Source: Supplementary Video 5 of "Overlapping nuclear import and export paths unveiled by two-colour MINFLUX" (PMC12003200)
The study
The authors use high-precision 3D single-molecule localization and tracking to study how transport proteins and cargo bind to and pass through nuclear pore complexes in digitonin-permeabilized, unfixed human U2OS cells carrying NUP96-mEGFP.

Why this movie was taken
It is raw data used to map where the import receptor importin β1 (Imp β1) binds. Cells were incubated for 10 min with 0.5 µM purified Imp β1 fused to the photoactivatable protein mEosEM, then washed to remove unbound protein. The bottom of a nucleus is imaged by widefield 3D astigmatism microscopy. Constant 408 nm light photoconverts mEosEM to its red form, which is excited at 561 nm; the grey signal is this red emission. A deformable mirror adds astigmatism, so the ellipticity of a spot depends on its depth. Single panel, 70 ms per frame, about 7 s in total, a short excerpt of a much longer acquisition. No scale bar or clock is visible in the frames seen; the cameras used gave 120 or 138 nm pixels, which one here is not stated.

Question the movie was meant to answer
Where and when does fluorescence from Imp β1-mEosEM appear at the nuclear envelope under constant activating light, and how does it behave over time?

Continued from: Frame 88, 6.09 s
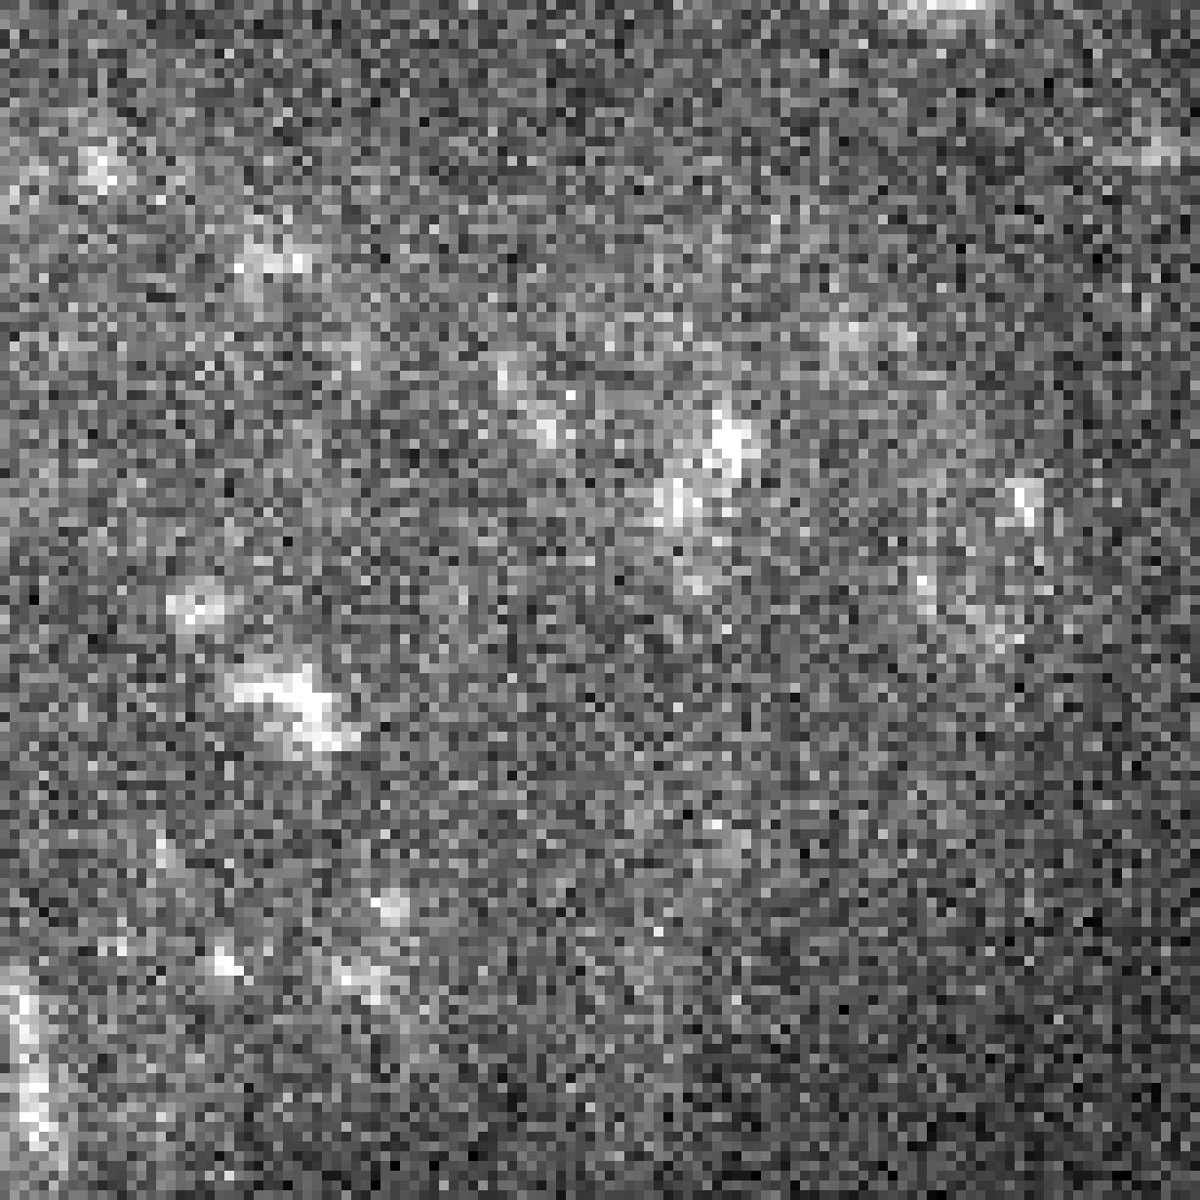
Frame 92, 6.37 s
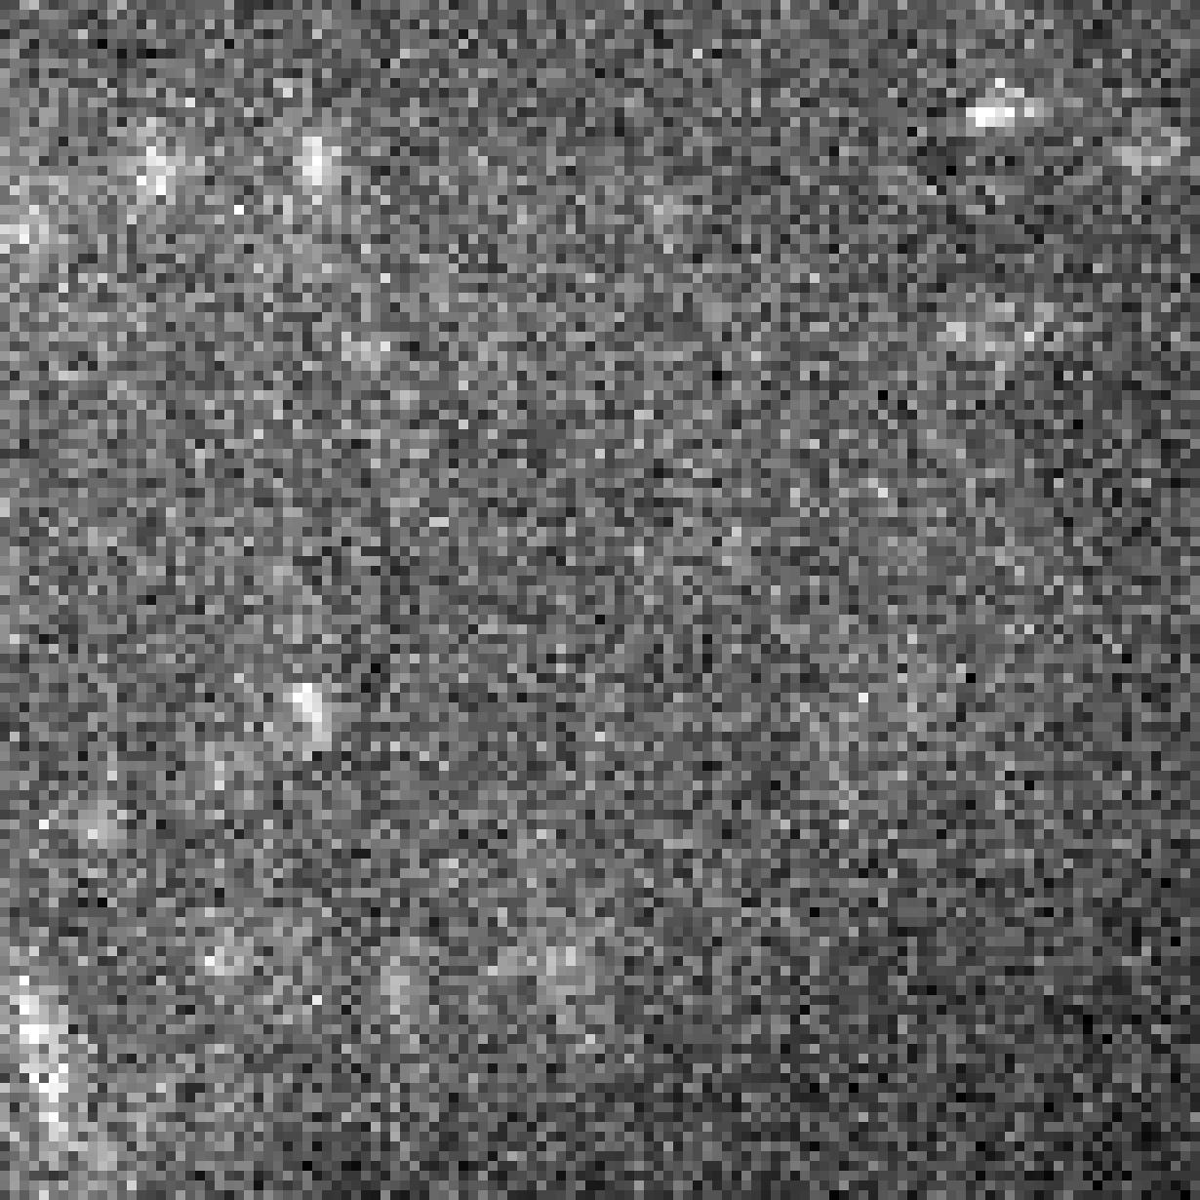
Importin β1 left of centre now shows most clearly that its long-lived signal comes from more than one molecule. The sideways-stretched part beside the upright emitter persists to 6.30 s and is gone by 6.37 s, while the upright one stays in place, extending that site's apparent occupancy from 3.57 s to about 2.8 s. Independent loss, with different elongations, fits two importins at different depths, probably in neighbouring pores. Another importin, about 2 µm away toward the upper left, holds for four frames and vanishes in the same exposure.

Elsewhere, the bright pair right of centre vanishes within one exposure at 6.16 s, whereas two weaker neighbours high in the centre brighten, keep their sites through 6.23 s and are largely lost by 6.30 s. Blinking, bleaching or release could end any of these. At the upper left, an emitter stays fixed from 6.16 s to now. The central region is nearly dark, and the bright new emitter near the top right lies outside the apparent nucleus. Importins still emitting at the upper left and along the lower left edge nevertheless argue against general release.

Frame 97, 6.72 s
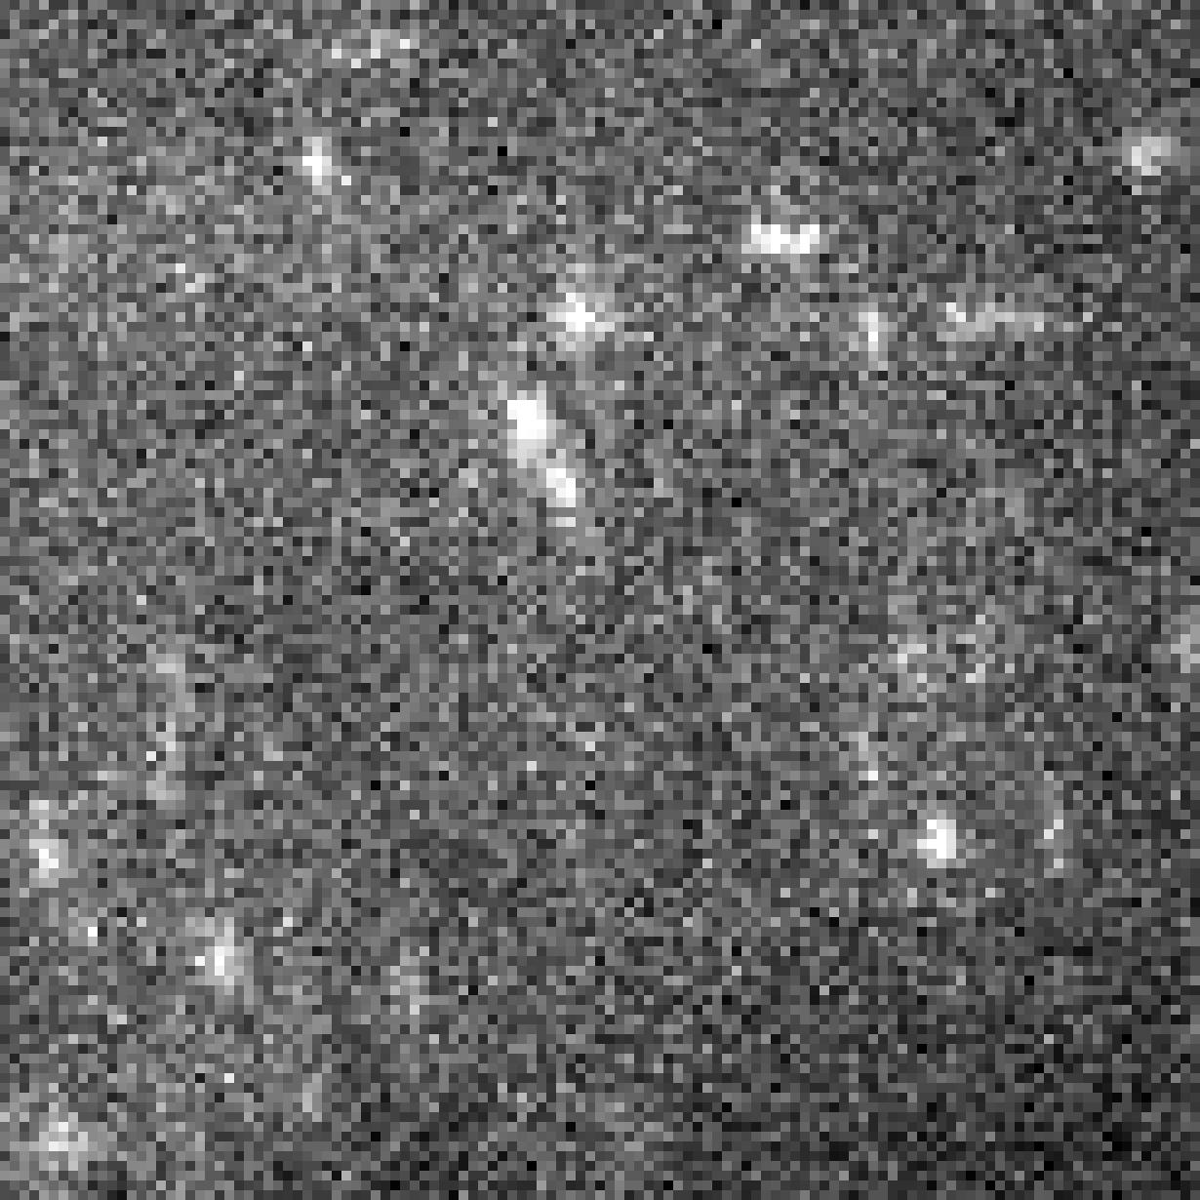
Importin β1 left of centre finally goes dark. The upright emitter regains its broad base at 6.44 s, narrows at 6.51 s and is undetected from 6.58 s to now, ending about 3 s of apparent occupancy. The returning base again points to several molecules there. Bleaching, a long dark state or release could explain the loss.

Other sites stay occupied. An emitter at the upper left is visible in every frame, confined for at least 350 ms, probably on FG repeats. A weak site at the lower left brightens in place at 6.65 s, as an additional conversion would produce. The steady emitter near the upper right corner also remains, outside the apparent nucleus; its signal is too weak for small shape changes to mean much.

Above centre, one importin holds still from 6.58 s while light extends above it at first and below it now. Neighbouring molecules lighting in turn explain this better than movement. New emitters at the upper right also argue against net release, so much of the bound population apparently remains.

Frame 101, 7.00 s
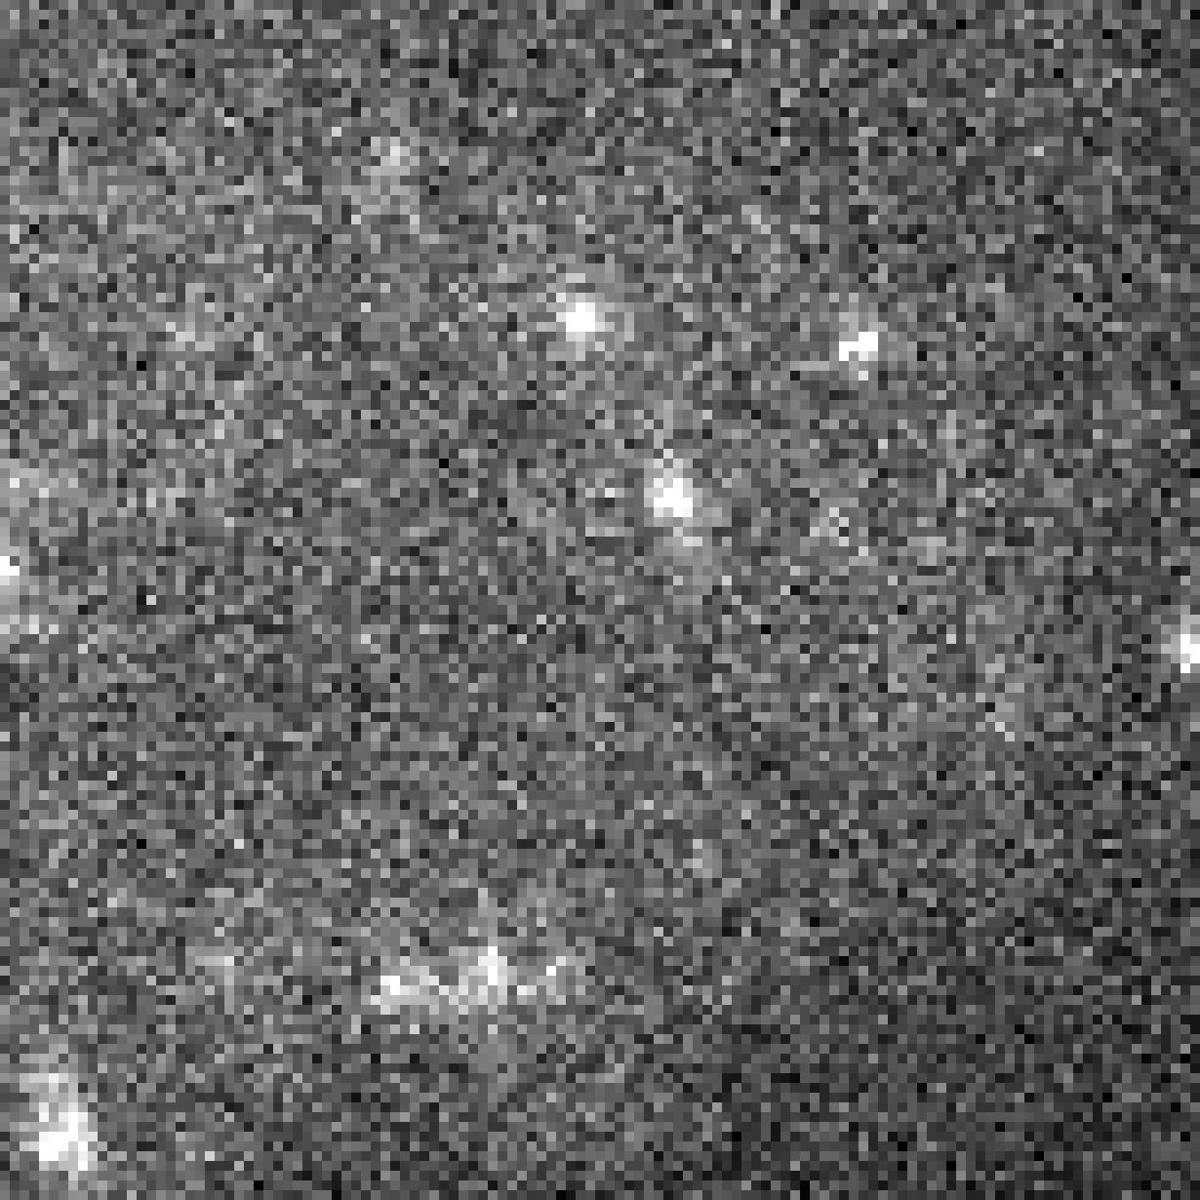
Importin β1 remains bound at several sites as long-lived signals end one by one, each on its own schedule. Above centre, one importin keeps its place in all five frames, confined for at least 280 ms. The one just below it, seen from 6.58 s, dims at 6.93 s and is gone by 7.00 s. The light that extended below it was already lost by 6.79 s, supporting separate molecules. Another importin appears about 2 µm away while the dimming one is still visible, so neither has travelled.

The sideways-stretched emitter higher up holds to 6.93 s, then vanishes within one exposure, as bleaching, blinking or release could cause. The upper-left site goes undetected from 6.86 s. So does the emitter near the upper right corner, which had glowed steadily since the start. Such an abrupt end fits one bright, slow-bleaching fluorophore or small deposit outside the apparent nucleus better than a pore revisited by many importins.

The lower-left-corner site stays lit and brightens, probably through an added conversion. An elongated band nearby, over 2 µm long, probably joins several importins or includes strongly defocused ones. Continued lighting of new sites suggests many importins remain bound, despite fewer bright spots now.

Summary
Importin β1 carries cargo through nuclear pores by binding FG repeats. In these permeabilized, washed cells, the retained importin is probably held mainly there, and 408 nm light reveals a few mEosEM-tagged molecules at a time. At 0.00 s about a dozen spots are visible, mostly within the hazy area that probably marks the nucleus. By 0.35 s most have been replaced by others. About four in five emissions last one to three frames, but some stay put for 280–350 ms or longer.

Certain sites keep returning. The upper-left one is seen from 0.91 to 2.87 s. The one left of centre emits from 1.68 to 2.31 s, from 2.66 to 3.15 s, and in every frame from 3.57 to 6.51 s, always in the same place. Changing shapes and overlapping signals suggest several importins contribute there. The emitter near the upper right corner is different: it glows faintly and almost without a gap until 6.79 s, stops within a frame or two, and lies over 3 µm outside the apparent nucleus, so it probably does not mark a pore. About 17 spots are detected per frame in the first two-thirds and 15 to 16 in the last third, so no clear net release is evident.

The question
The movie answers partly. Importin β1 signal appears at discrete spots throughout the 7 s, at unsynchronized times. Detected spots are about five times denser inside the apparent nuclear outline than outside it, which fits binding at the envelope. Most hold position, then vanish, and some sites relight: the one left of centre has three separate bouts, and the lower-left one is lit at 1.40, 2.80, 5.81 and 7.00 s. Coexisting neighbours at 3.85 and 5.67 s argue against travel between those sites. This fits a bound population sampled by photoconversion. However, NUP96 is not shown, so pore location is inferred; the outline comes only from haze; spot shape gives only qualitative depth; and bleaching, blinking and unbinding cannot be separated. Seven seconds cannot show long-term depletion.

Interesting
First, the lower-left corner gives bright, often extended light in about 70% of frames. Clustered pores or importin-rich pores could explain it, as could a non-pore deposit. Confidence is moderate for a hotspot, low for its cause. Aligning localizations with NUP96-mEGFP and counting them per pore would test this.

Second, signal persists at single sites for hundreds of milliseconds to about 3 s. An importin β pool that stays on pores for minutes is known in permeabilized cells without RanGTP (PMC4375889), so long stays are plausible. Successive conversions could mimic them, and so could blinking: the related mEos3.2 blinks over several seconds (PMC7536177). Confidence is high for recurrence, low for single-molecule residence. Adding RanGTP or excess unlabelled importin, with fixed-cell controls for blinking and bleaching, would help.

Third, the envelope is probably not flat. Emitters recur along a straight line about 4 µm long above centre, several times more often than in most parallel strips beside it, with a faint ridge of haze beneath. Sideways-stretched and upright emitters also lie about 2 µm apart at 2.80 s. A fold or groove lined with pores could explain the line, though a chance row of active sites cannot be ruled out; binding at different depths within pores is a less likely cause of the shape differences. Confidence is moderate. Calibrated 3D positions compared with each pore's NUP96 height would distinguish these.

